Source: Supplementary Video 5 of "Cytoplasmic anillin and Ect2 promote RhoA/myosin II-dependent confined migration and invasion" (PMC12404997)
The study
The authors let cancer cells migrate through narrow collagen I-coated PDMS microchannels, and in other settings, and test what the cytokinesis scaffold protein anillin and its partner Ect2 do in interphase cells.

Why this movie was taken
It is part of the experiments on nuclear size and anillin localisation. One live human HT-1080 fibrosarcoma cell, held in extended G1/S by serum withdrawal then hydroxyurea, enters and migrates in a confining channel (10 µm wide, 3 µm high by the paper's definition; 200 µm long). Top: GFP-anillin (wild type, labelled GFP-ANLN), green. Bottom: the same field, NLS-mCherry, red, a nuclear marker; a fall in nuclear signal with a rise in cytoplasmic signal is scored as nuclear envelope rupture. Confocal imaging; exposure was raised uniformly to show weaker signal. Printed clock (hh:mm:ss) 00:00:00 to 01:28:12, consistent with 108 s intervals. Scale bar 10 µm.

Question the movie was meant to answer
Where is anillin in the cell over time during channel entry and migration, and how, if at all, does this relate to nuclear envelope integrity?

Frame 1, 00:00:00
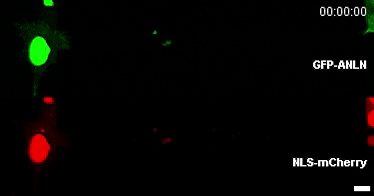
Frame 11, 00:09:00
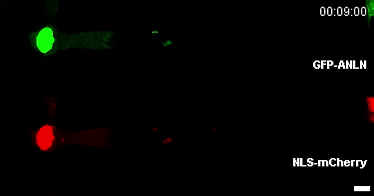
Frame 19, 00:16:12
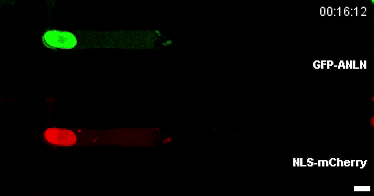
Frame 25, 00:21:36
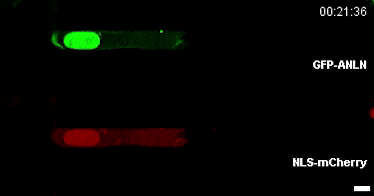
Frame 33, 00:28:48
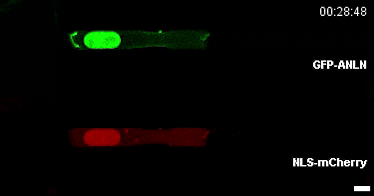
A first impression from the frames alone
Rear anillin precedes the visible leak, so contraction behind the nucleus could help cause the rupture instead of only following it. GFP-anillin arcs with no NLS-mCherry match are present behind the nucleus by 00:12:36, while it is still outside the channel. They persist at 00:16:12 as the front of the nucleus squeezes in. The clear NLS-mCherry leak comes only at about 00:18:00-00:19:48, as the trailing half of the nucleus clears the entrance, and the arcs then become a strong crescent. The expected order is rupture, then release, then cortical recruitment. This order also allows a feed-forward loop (inference): a small cytoplasmic anillin pool primes a contractile rear, that rear pressurises or pushes the wedged nucleus, the envelope fails, and released anillin strengthens the same cortex. Against a pure push, the front of the nucleus moved first and stretched ahead of its rear, which suggests pulling. A small early leak hidden by saturation is also possible.

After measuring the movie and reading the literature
Anillin gathers at the rear before nuclear leak
In this one cancer cell squeezing into a narrow channel, the scaffold protein anillin gathers at the rear edge about 5-7 minutes before the nucleus visibly leaks; the paper already reports this order and the contraction-rupture feedback loop drawn from it.

What cannot be tested comes first: no movie here relaxes the rear cortex or reports force, so cause is open. The count is one cell.

A cell pushing a large nucleus into a narrow slot must squeeze it, and squeezed nuclei can tear. The first reader saw anillin, a scaffold for contractile actomyosin, gather behind the nucleus before the tear, and proposed that rear contraction helps cause it.

The order is real in this cell. Time points are stored twice, at 108 s steps. Behind the nucleus GFP-anillin rises from 50 at 9.0 min to 105 at 12.6 min, while NLS-mCherry there falls from 44 to 33. It is not nuclear halo: the green/red ratio around the nucleus doubles at the rear (1.28 to 2.63) and stays at or below 1.08 in front. The main leak begins between 18.0 and 19.8 min: unsaturated nuclear red inside the channel reads 205, 206, 163, 127 from 16.2 to 21.6 min. Two results cut against a simple story. Red over green ahead of the nucleus drifts up from 14.4 min, so a small earlier leak is possible. And the arc strengthens gradually, with a dip at 14.4 min and no step at the leak.

The causal reading goes beyond the movie. The nuclear front moves well ahead of its rear, which catches up only as the leak begins; pulling or pressure from behind would both do this. Videos 1 and 2 show rear anillin during entry, 2 of 2, without a leak marker. Neither Video 6 nor 7 gives a clean order; in Video 6 the entrance signal is contaminated and falls just after the leak.

The source paper already has it. This video's legend says ACEs precede entry and are enriched after rupture. Figure 2i shows the rear arc coming first in roughly 70-75% of cells, and arcs only after rupture in 20-25% (n = 69 and 91), so a prior arc is common, not obligatory. Figure 4e,g shows arcs before and without rupture in vivo. Extended Data Figure 6 and Figure 5j draw contractility leading to rupture, release and more contractility; paper and preprint call it positive feedback. The dual anillin/Ect2 mutant ruptures less, but it also enters less and more slowly, and rear and front are not separated.

Verdict: observation confirmed; cause plausible, partly supported, and already published. What remains is narrow: whether the rear cortex itself sets the moment of rupture.

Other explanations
1. Geometric squeezing ruptures the nucleus and the arc is a bystander or a response to nuclear confinement: fits leak as the trailing nucleus clears the entrance and arcs without rupture in other cells; against, the dual mutant ruptures less, though it also enters less. About 35% for this cell. 2. Pulling from the front: nuclear front advances 28 px, rear 8 px from 12.6 to 18.0 min; pressure behind could give the same shape, so it does not decide. About 35%. 3. Small early leak feeds the arc: mCherry/GFP ahead of the nucleus drifts up from 14.4 min; against, the arc is clear at 12.6 min and in-channel nuclear mCherry is flat from 16.2 to 18.0 min. The drift could also be anillin leaving the cytoplasm for the cortex. About 15%. 4. Nuclear halo or crowded cytoplasm: rear GFP/mCherry doubles while front stays low. About 3%. Rivals 1 and 2 can act together with a rear push, so these are not exclusive.

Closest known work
PMC12404997 (opened): same movie, same order, same loop; what is left is separating rear from front contraction and a per-cell lag from rear ACE to rupture. PMC10802709, its preprint (opened): says increased actomyosin contractility promotes NE rupture, exacerbating anillin/Ect2 exit, and proposes positive feedback. PMC5527285 (abstract only): actomyosin drives NE rupture through Rho-ROCK; abstract does not mention channel entry. PMC11338266 (abstract only): pulling and pushing forces on nuclei in confinement; no anillin mentioned.

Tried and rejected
Nuclear GFP loss as a release clock: about 270-410 GFP pixels are saturated in frames 13-27, unusable. Nuclear mCherry outside the channel sits on a plateau of 232, so only the in-channel part was used. The rear ROI integral jumps at 19.8 min in red as well as green, as the ROI grows, so it was not read as recruitment. The ring measure near the nucleus falls after 19.8 min because the nucleus moves away from the rear membrane, so it was used only before the leak. The sharp strengthening at the leak that the first reader saw was not found; the rise is gradual. Video 6 box measure is contaminated and falls, not rises, just after its leak. Searches 34 and 35 for a RhoA nuclear-influx paper and a rear-cortex-contraction paper did not return them.

